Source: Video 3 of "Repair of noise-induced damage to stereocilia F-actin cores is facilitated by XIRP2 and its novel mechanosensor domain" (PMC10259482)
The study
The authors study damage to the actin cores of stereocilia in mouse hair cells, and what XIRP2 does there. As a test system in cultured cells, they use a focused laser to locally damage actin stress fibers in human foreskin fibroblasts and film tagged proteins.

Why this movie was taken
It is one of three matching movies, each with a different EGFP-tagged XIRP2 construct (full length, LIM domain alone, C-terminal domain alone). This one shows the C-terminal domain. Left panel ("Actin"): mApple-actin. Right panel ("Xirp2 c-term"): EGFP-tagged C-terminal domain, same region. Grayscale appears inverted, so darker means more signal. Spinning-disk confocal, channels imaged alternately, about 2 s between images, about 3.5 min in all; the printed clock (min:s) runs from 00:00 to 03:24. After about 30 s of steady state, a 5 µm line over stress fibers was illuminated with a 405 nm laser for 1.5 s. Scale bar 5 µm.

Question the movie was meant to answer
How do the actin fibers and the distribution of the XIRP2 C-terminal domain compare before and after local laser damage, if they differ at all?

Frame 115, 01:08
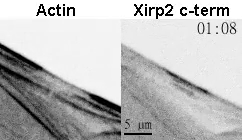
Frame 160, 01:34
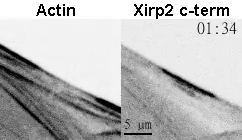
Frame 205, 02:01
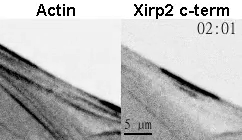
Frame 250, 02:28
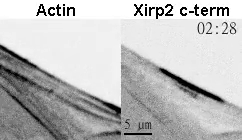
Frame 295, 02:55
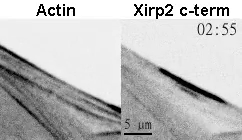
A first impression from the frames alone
The XIRP2 C-terminal domain, without its own LIM domain, concentrates strongly on yielding actin that contains little actin. Seen: before the laser the domain is mostly cytoplasmic, with faint fiber lines. From about 00:44 it gathers on the strand between the retreating cable ends and reaches the display limit, although mApple-actin there is sparse and the dense cable ends are not enriched. Established: damaged or strained stress fibers recruit LIM proteins such as zyxin. Inference: this domain senses an altered actin state, directly or through an unlabelled partner. The notes report that the full-length protein does not gather in the matching movie, which would suggest the site is masked in the whole protein. This is one cell.

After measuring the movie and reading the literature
A damage-sensing protein piece marks torn actin cables
In the one cell filmed, after a laser cut a tense actin cable, the tail piece of XIRP2 gathered over about a minute on the thin strand still bridging the widening gap and not on the thick cut ends, which the source paper already reports as its main result for this experiment.

What this movie cannot test comes first: nothing measures or removes tension, no partner is depleted, EGFP alone was not filmed, and there is one CTD cell. The cause is therefore inferred.

The observation itself is sound. When the taut cable at the cell edge is cut, its thick ends pull apart and a thin remnant stretches between them. Actin in the gap falls from about 207 to 65. The XIRP2 tail first dips with the laser, recovers, rises above noise at about 45 s on the clock and reaches roughly three times its starting level. It lies on a residual actin ridge, and a weaker inner streak behaves alike. Dense ends, deeper cytoplasm and intact bundles stay flat. Clipping makes late values lower bounds, but the rise begins with no clipped pixels.

In the two companion movies, one cell each, neither full-length XIRP2 nor its LIM domain exceeds its starting level in the gap. The paper's ten-cell averages agree that only the tail rises strongly.

I then asked whether recruitment follows local thinning. Onset occurs in 71 of 113 columns along the cable. In 54 flanking columns it comes a median 8 s after actin has dropped below 0.6 of its start, and the faster-retreating side starts earlier at equal distance from the cut. Against this, 17 of 88 columns that thinned below 0.75 never recruit, and distance alone predicts onset nearly as well (rho 0.91 against 0.96). Bleaching, about 21% on intact bundles, accounts for part of the apparent thinning. Partial thinning alone is thus not sufficient.

The best reading is that the tail recognizes strained or altered residual actin, directly or through a partner. Paxillin and zyxin mark similar sites. The tail can also pull down monomeric actin, though a sharp strand fits that less well. Whether the full-length protein is masked, outcompeted by its own F-actin binding, or merely expressed differently is undecided.

This is the source paper's own result. Figure 7I shows this cell, 7J the ten-cell trace and 7K the location. The text proposes a new mechanosensitive domain and autoinhibition, and warns that a partner is not excluded. The fragment-versus-whole contrast is also known for testin and Prickle2.

All that is left is the order of onset along one cable. Unclipped intensities from the ten filmed cells, with tension removed in matched cells, would decide it.

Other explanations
Estimates exclude one another and the 75% above.
1. Thinning or crosslinker loss exposing sites, with no role for tension (about 12%). For: onset at about half of the starting actin. Against: columns 27-36 end at 0.60-0.69 of start without onset, although bleaching (intact bundles 0.79) makes true thinning smaller. Not separable from strain here.
2. Monomeric or freed actin (about 8%). For: CTD pulls down G13R gamma-actin (Fig 8C). Against: a sharp strand on a residual actin ridge, cytoplasm flat.
3. Artefact of EGFP, focus, bleaching or clipping (about 2%). Against: the rise begins with no clipped pixels, actin falls in the same place, intact bundles do not gain CTD, and the other two EGFP constructs show no gain in the gap. EGFP alone was not filmed.
4. Other, including a laser-released signal spreading from the cut (about 3%). Against: left and right onset differ at the same distance.
Separate question, why the full-length protein fails: masking (paper's suggestion), competition by ordinary F-actin binding through its N-terminal part (Fig 8D), or expression level and a clipped full-length display. Undecided here.
The partner version stays open: paxillin and zyxin gather at such sites over comparable times, paxillin on average 14 s ahead of zyxin.

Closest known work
PMC10259482 (source; opened): same cell, same result, same interpretation. Nearest known paper. Left as new: only the order of onset along the cable in 1 cell.
PMC3749209 (opened, passages): paxillin and zyxin gather on thinning stress-fiber sites; their LIM domains are necessary and sufficient. Same geometry; different domain.
PMC12157626 (opened, passages): Prickle2 LIM region binds stressed actin and the full-length protein does not; it also summarizes the same for testin. Same fragment-versus-whole contrast; different domain.
PMC11118565 (abstract only): zyxin LIM domains bind tensed filaments and bridge broken ones.
PMC3280289 (abstract only): Xirp1 and Xirp2a in laser-wounded zebrafish muscle; same family, other tissue and no strain-site assay seen in the abstract.

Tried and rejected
Edge-tracked kymograph with mis-fitted edges discarded. The full-length 'intact cable' control fell on the printed clock and is not used. My earlier statement about thin intact bundles was unmeasured; it is replaced by the intact-bundle measurement in a check. A strict 'half to two thirds' threshold is dropped: flanking onset ranges 0.25-0.70. 'CTD blocks actin refilling' rejected as a claim: gap actin stays low here, refills in the full-length movie (70 to 182) and partly in the LIM movie (65 to 112), but there is 1 cell each with different retraction. Searches for a non-LIM strain-sensing domain like this one returned only the source paper.

